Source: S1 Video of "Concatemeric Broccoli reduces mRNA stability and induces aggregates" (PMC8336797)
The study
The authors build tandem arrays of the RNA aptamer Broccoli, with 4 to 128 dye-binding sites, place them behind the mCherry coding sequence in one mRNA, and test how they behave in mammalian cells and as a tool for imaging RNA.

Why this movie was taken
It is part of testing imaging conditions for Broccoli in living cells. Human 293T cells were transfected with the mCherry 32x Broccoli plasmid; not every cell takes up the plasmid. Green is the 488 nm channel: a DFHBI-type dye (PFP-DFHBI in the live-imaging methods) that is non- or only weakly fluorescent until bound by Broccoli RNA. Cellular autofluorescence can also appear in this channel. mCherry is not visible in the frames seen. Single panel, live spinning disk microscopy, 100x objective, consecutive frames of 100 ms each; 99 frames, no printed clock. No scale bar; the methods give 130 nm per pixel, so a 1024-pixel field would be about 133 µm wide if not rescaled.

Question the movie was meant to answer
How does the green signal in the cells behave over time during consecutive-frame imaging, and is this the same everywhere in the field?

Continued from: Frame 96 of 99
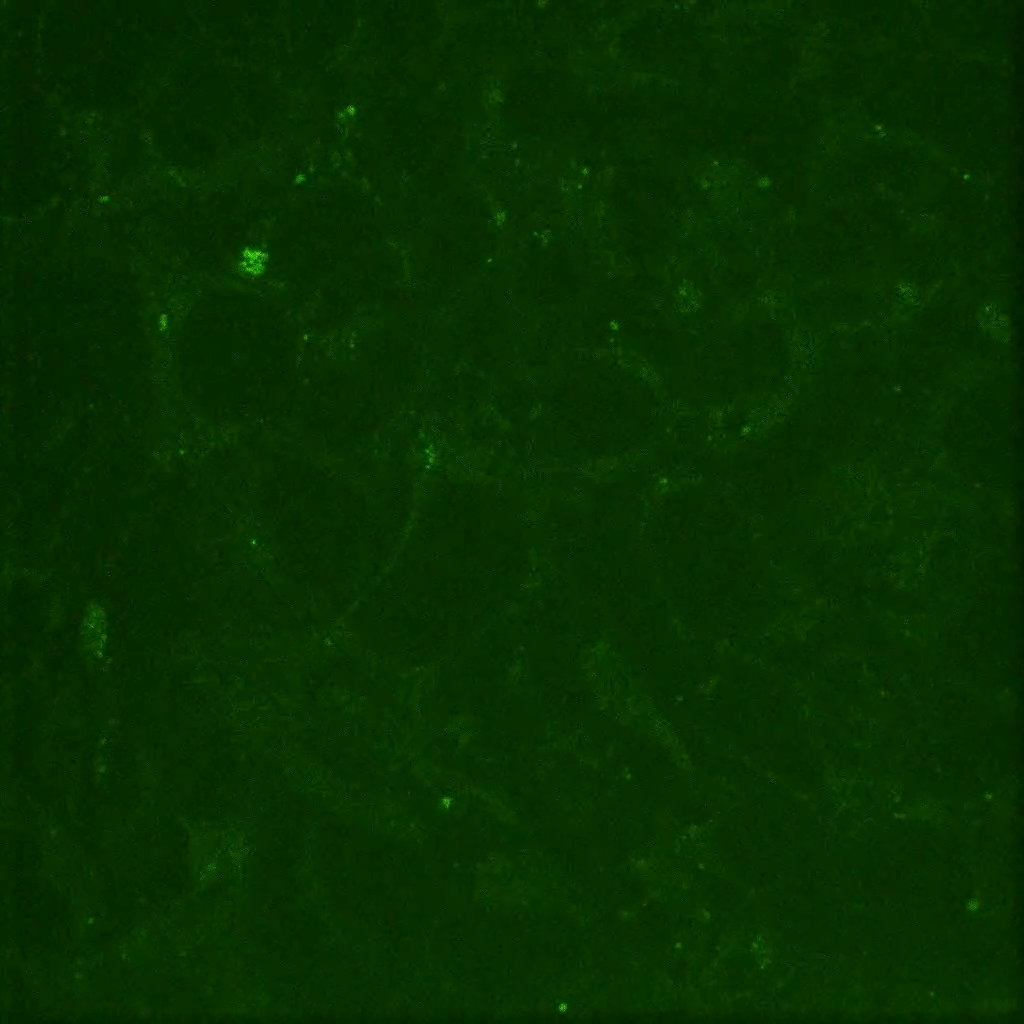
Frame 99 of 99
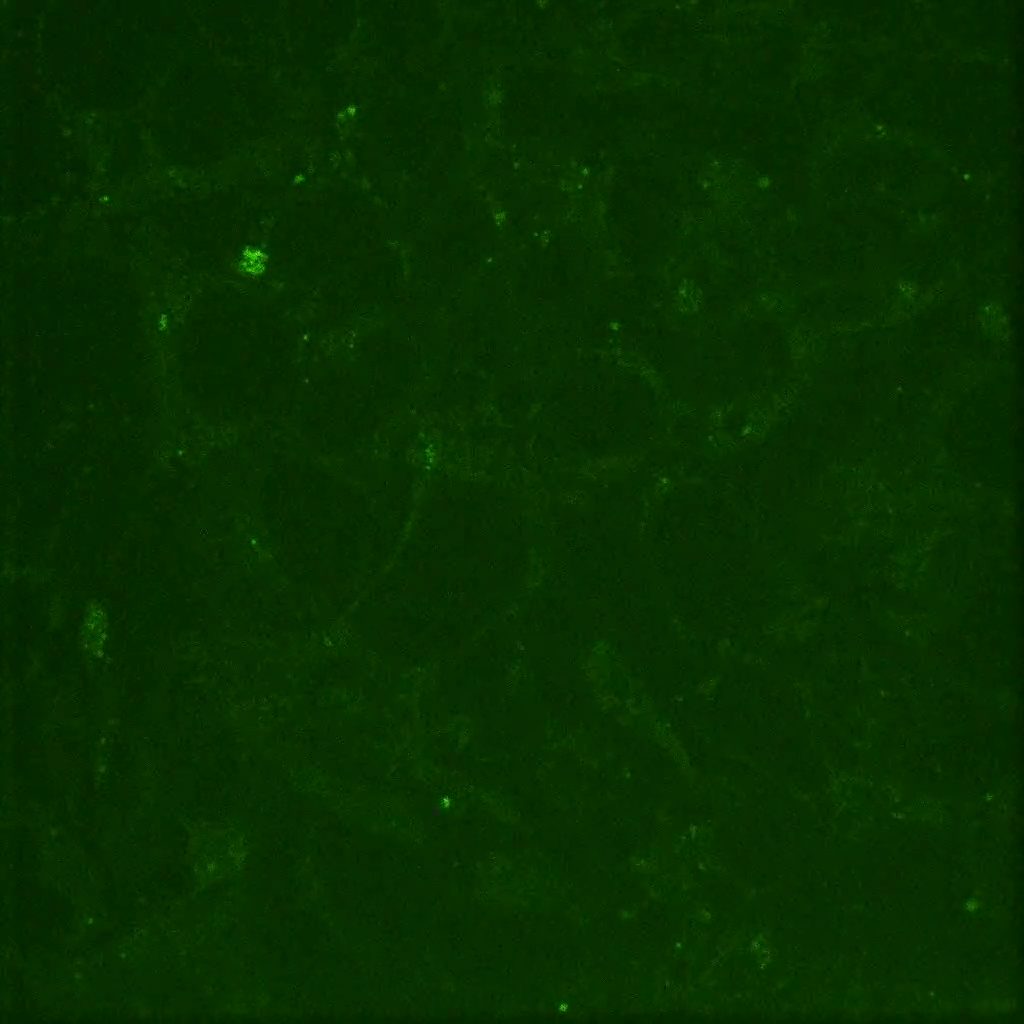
The cells end the movie unchanged. Over these last 0.3 s the perinuclear haze stays at its floor, no formerly bright cell relights, and the largest cluster, the elongated one at the left and the granule at the bottom of the field hold their place and brightness. The cytoplasm beside the nuclei right of centre looks slightly fainter, but only within flicker.

Across 9.8 s, the signal did not behave the same everywhere. Diffuse fluorescence in the bright, probably transfected cells halved in about 0.4 s and fell by the same course in each, to a few per cent at the end. The crescent's inclusion and the upper-right cluster went with it or nearly so, and the vacuolated cell's bodies followed over 2 to 4 s, partly delayed by saturation. The largest cluster lost only about a third and the elongated one about half, slowly. The fast pool is the best candidate for dye on Broccoli arrays, lost by light-driven isomerisation or bleaching faster than fresh dye restored it, probably with the mRNA still present. The slow granules are more likely autofluorescence. Brief exposures separated by dark pauses would test whether rebinding restores the signal.

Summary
Transfected 293T cells transcribe an mRNA carrying mCherry and 32 Broccoli repeats, and folded aptamers can make bound dye fluoresce. In other work on the related aptamer Spinach, light isomerises the bound dye, which can escape, and this loss is reversible (PMC8016939). Brightness therefore reflects RNA, dye supply and light exposure together.

At 0 s a few cells had bright cytoplasm around dark, probably nuclear, interiors. Their diffuse signal lost about a sixth in the first 0.1 s and half in about 0.4 s, following the same course in each cell whatever its starting brightness. About a quarter was left at 0.8 s and under a tenth by 3.5 s, near the floor. The crescent's inclusion fell with its cytoplasm, the upper-right cluster slightly later, and the vacuolated cell's bodies over 2 to 4 s. The largest cluster lost only about a third by 9.8 s and the elongated one about half. No transfected cell relit. The mRNA itself probably remained, since degradation or export should be much slower than this loss. Meanwhile small granules moved: one ran about 2 µm in under a second, and another beside a nucleus brightened, vanished at 5.1 s and returned at 6.3 s, as vesicles crossing the optical section would.

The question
The movie answers the behaviour part clearly: the signal falls under continuous imaging, but not equally everywhere. Frames 1 to 9 show diffuse cytoplasm losing about three quarters of its signal, frames 9 to 41 show the vacuolated cell's bodies fading, and the rest shows a slowly declining remainder, including the largest cluster.

It answers only partly what these pools are, since mCherry is not shown and there is no untransfected or dye-free control. By itself it cannot separate reversible dye loss from permanent bleaching. The companion S2 Video helps: it shows this same field at one 100 ms frame every 5 s. Its first frame has these cells in nearly the same shapes and positions, whereas by its end they have changed, so it most likely followed this movie. There the bright cytoplasm is back at roughly two thirds of its level here at 0 s, and the upper-right cluster and the vacuolated cell's bodies are bright again, whereas the largest and elongated clusters remain near half. If the order is right and display scaling is similar, the fast pool recovered in the dark, as dye exchange predicts, and the slow clusters bleached permanently.

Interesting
1. One bright cell is filled with large dark compartments (frame 1). They may be vacuoles from transfection stress or dye toxicity. The same cell keeps them through the 30 min of S2 Video, which argues against imminent collapse, but with a single example I am unsure of any link to Broccoli. Membrane, lysosome and viability dyes, with counts across empty-vector, mCherry-only and Broccoli cells, would test this.

2. A rounded inclusion in the crescent-shaped cell fades with its cytoplasm, the upper-right cluster nearly so, and the vacuolated cell's bodies seem to lag. Those bodies were saturated at first and then halved in about half a second, so much of the lag may be a display limit. All three probably hold the same dye, perhaps on RNA-rich condensates; I am moderately confident of the shared dye, less of the structure. mCherry-sequence FISH with lysosome and stress-granule markers, at unsaturated exposure, would help.

3. Bright cells have dark nuclei, consistent with efficient export of the repeat-bearing mRNA. I am moderately confident of the exclusion, less of its cause: aptamers might fold poorly, or dye be scarce, in nuclei. Fractionation, FISH and a nuclear-retained Broccoli control would distinguish these.

